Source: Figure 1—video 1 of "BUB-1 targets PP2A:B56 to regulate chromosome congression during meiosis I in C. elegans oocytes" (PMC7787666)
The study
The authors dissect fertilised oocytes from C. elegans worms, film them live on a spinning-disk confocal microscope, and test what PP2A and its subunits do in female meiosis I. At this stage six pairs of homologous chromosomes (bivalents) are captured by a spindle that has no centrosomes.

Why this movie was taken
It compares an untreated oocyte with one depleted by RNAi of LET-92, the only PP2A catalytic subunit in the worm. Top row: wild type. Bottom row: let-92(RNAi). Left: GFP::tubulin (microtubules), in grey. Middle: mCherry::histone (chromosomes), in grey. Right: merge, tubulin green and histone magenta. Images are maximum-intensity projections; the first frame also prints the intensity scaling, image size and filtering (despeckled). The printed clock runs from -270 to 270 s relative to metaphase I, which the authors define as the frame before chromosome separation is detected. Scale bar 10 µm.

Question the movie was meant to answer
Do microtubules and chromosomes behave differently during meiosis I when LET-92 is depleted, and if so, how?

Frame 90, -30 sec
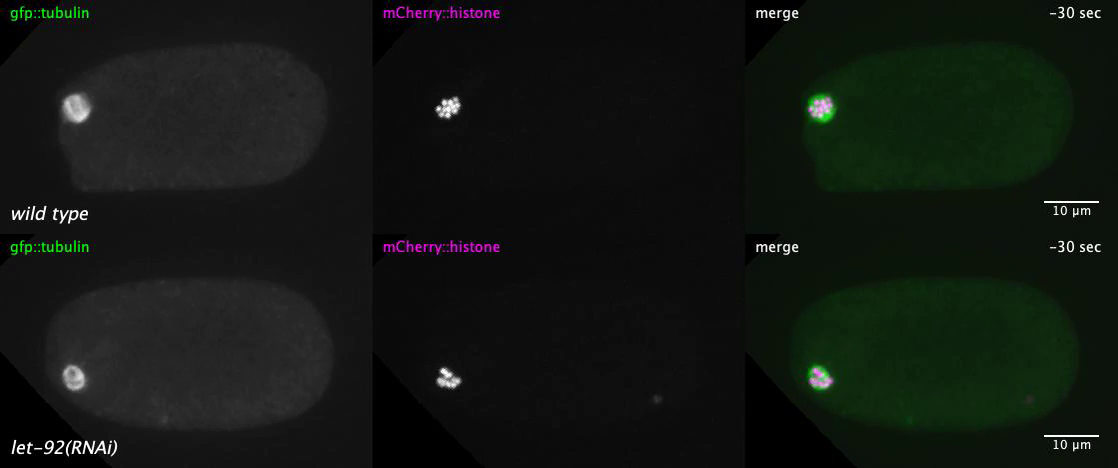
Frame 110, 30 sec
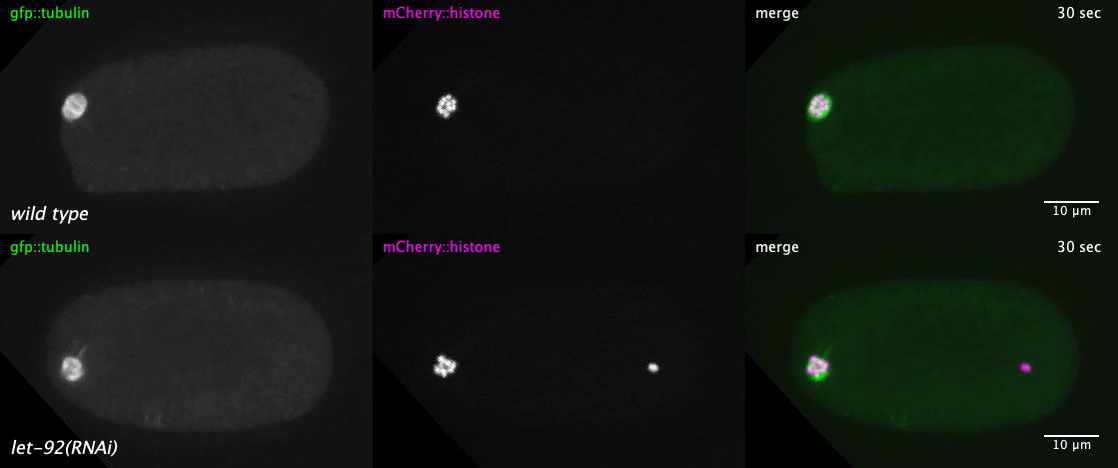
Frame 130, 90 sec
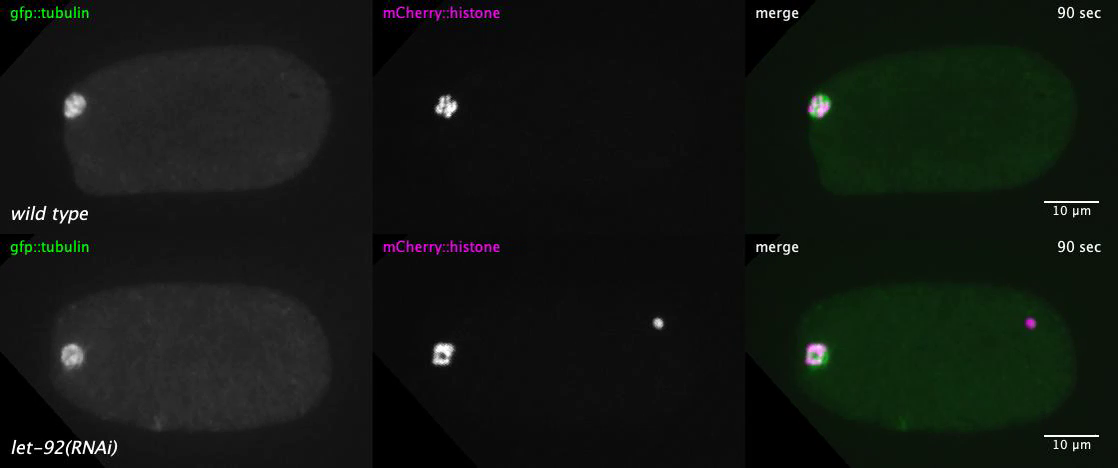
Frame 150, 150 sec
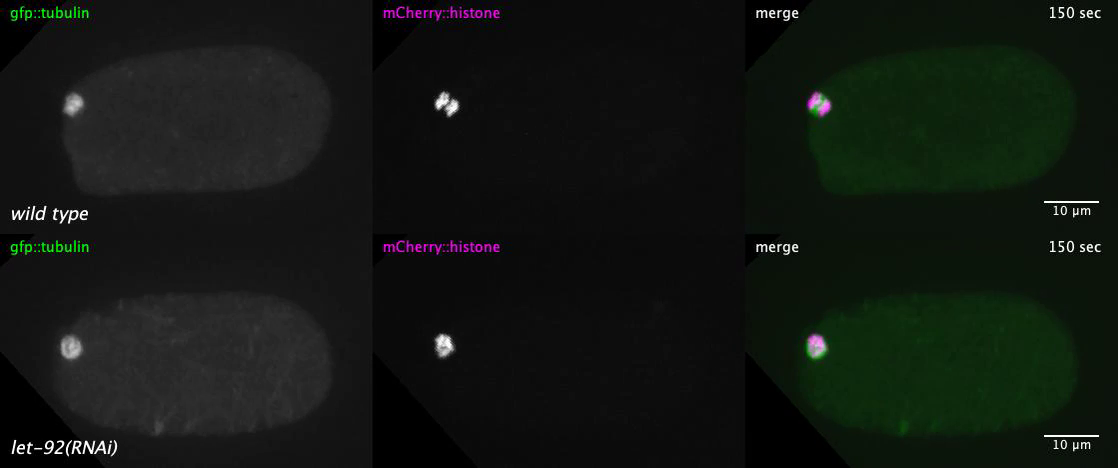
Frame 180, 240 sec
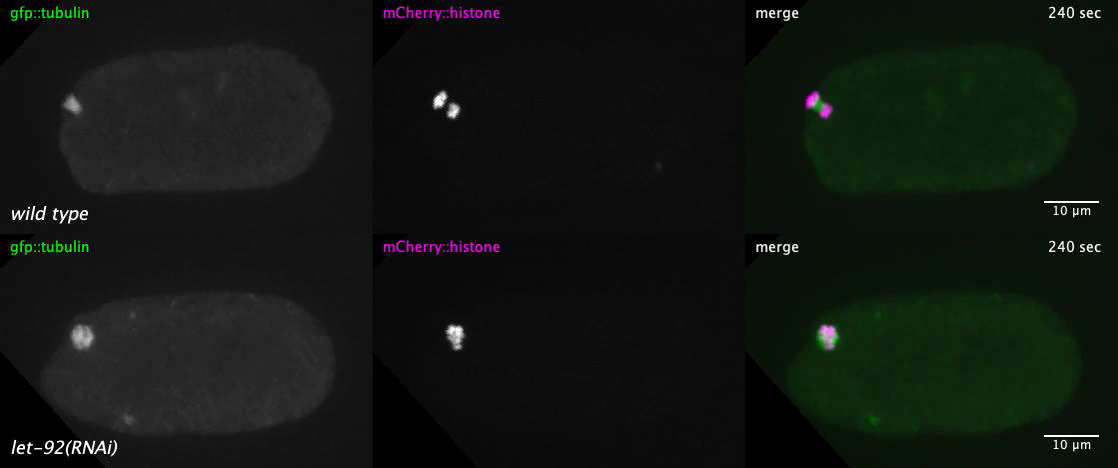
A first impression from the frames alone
LET-92-depleted oocyte builds lasting microtubule foci away from its chromosomes. Seen: a small GFP::tubulin focus appears at the cortex from about -90 s, persists and is brighter by 120-150 s. By 270 s a short branched fibre also lies near the cortex close to the spindle. The wild-type oocyte shows only faint, diffuse patches. Known: acentrosomal meiotic spindles normally concentrate microtubule assembly around chromatin. Inference: PP2A loss may release nucleation, branching or stability of microtubules away from chromatin, so the phenotype may include misplaced assembly as well as poor sorting. Focal depth and single-cell variation could exaggerate the contrast.

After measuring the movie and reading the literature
Stray microtubule clusters in PP2A-depleted worm eggs
In one of one filmed worm egg depleted of the phosphatase PP2A, a small microtubule cluster near the cell surface, far from the chromosomes, lasted and brightened for six minutes; a second depleted egg had a similarly placed, shorter-lived cluster of the spindle-pole protein ASPM-1, and the paired normal eggs had neither.

C. elegans oocytes lack centrosomes, and their meiotic microtubules normally concentrate round the chromosomes. The first reader saw a lasting tubulin focus at the cortex of the LET-92-depleted oocyte and proposed that PP2A restrains assembly away from chromatin. That cause cannot be tested in these films: there are no oocyte counts, no second tubulin movie and no two-marker imaging.

The observation holds in the one let-92 oocyte filmed with tubulin. The movie has 19 real time points. A focus on the lower cortex is present at 13 of 13 points from -90 to 270 s, its contrast rising from 12 to 37; a second, a short branched fibre, grows near the spindle from 210 s. At identical scaling, peaks above 15 number 10 in let-92 and 0 in wild type over the film. The foci carry no red signal. Against this, wild type equals let-92 at 30 s (13.3 against 13.0), has weak foci throughout, and the two hardly differ before -120 s.

A different let-92 oocyte with GFP::ASPM-1 has a compact cortical focus from about 60 to 220 s, contrast up to 48; its wild type never passes 7.7. It lies at the cell edge, far from the sperm DNA. So 2 of 2 informative let-92 oocytes show a cortical focus, and 0 of 2 wild types one of comparable strength. A paa-1(RNAi) still shows two tubulin foci off the chromosomes. However, the ASPM-1 focus has gone by 240 s, when the tubulin focus is still brightening, so that both are one structure is only inferred.

The main rival is ordinary sub-cortical foci, seen unusually well in one cell. CLS-2 cortical spots are a second: equally bright in both genotypes, but lasting longer in let-92 (to 140 s against 60 s, one oocyte each). They are gone by 180 s, before the tubulin foci peak, so they may seed but do not explain them.

The paper describes unfocused ASPM-1 at the spindle; I found no mention of foci elsewhere. All three figures showing this depletion were viewed. Ectopic asters are known after loss of PLK-1 or KLP-7, and ectopic poles after loss of ZYG-9/TAC-1. I found no report for PP2A, though two KLP-7 papers could not be opened. This is a new case of a known kind, from few cells. Counting foci in the authors' existing let-92 and wild-type z-stacks would decide whether it is general; klp-7, sur-6 and B56 depletions would address mechanism.

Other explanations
1. Normal sub-cortical microtubule foci, exaggerated by depth or cell-to-cell variation (about 20%). For: controls have such foci (PMC10569601); wild type here has weak ones and matches let-92 at 30 s. Against: full projections; >15 peaks 0 vs 10; ASPM-1 and paa-1 cases agree.
2. Microtubules on the cortical CLS-2 spots, presumed linear elements (about 12%). For: CLS-2 spots compact at about the time the tubulin focus forms, and last longer in the let-92 oocyte (last seen 140 s, gone at 180 s) than in wild type (last seen 60 s, gone at 100 s; sampled every 40 s, n = 1 each). Against: spots equally bright in both (maximum 67 wild type, 61 let-92), and gone while tubulin foci are still brightening at 180-270 s. They may seed the foci.
3. Indirect effect: pole material not used by a failing spindle gathers elsewhere. Not tested; compatible with the observation.
4. Sperm asters (<3%): foci far from sperm DNA, no red signal.
5. Aggregate, autofluorescence or repeated frames (about 5%): fibre shapes, no red signal, independent time points.

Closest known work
Nearest opened: PMC11312516 (preprint). PLK-1 depletion in C. elegans oocytes gives ectopic microtubule asters with ASPM-1, seen throughout the oocyte in 7/7 live oocytes; klp-7(RNAi) gives ectopic asters in 8/8. Same organism, stage, marker types and look; differs in being a kinase or depolymerase, not PP2A.
PMC9851561 (opened): ZYG-9/TAC-1 loss gives small ectopic poles near the spindle (5/17, 8/12, 8/18 vs 0/19 controls). PMC7328010 (opened): zyg-9 RNAi raises cortical microtubules. PMC10569601 (opened): normal sub-cortical foci depend on CLS-2, BUB-1 and KNL-1. PMC12669969 (opened): in fly oocytes PP2A-B56 docking promotes spindle binding of Mei-38; ectopic microtubules there came from taxol, not PP2A loss, so it supports spatial control by PP2A but not this phenotype.
PMC5829501 (abstract only): PP2A-SUR-6 in centrosome disassembly in embryos. PMC5450848 and PMC4576866 (KLP-7) could not be opened.
Left as new: only that PP2A loss joins the conditions with ectopic oocyte microtubule clusters, from few cells.

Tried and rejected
First detector run with an intensity-based spindle mask leaked spindle pixels; replaced by a fixed exclusion disc. CLS-2 spots as the sole explanation judged unlikely, not excluded. Constant peaks at (115,188) and (115,203) in checks are the printed label. ASPM-1 spots near (297,100) and (290,32) in the let-92 oocyte (up to 39.4 at 240 s) are elsewhere in the cell, one of them on the sperm side, and are not counted as the main repeat. Securin movie uninformative.

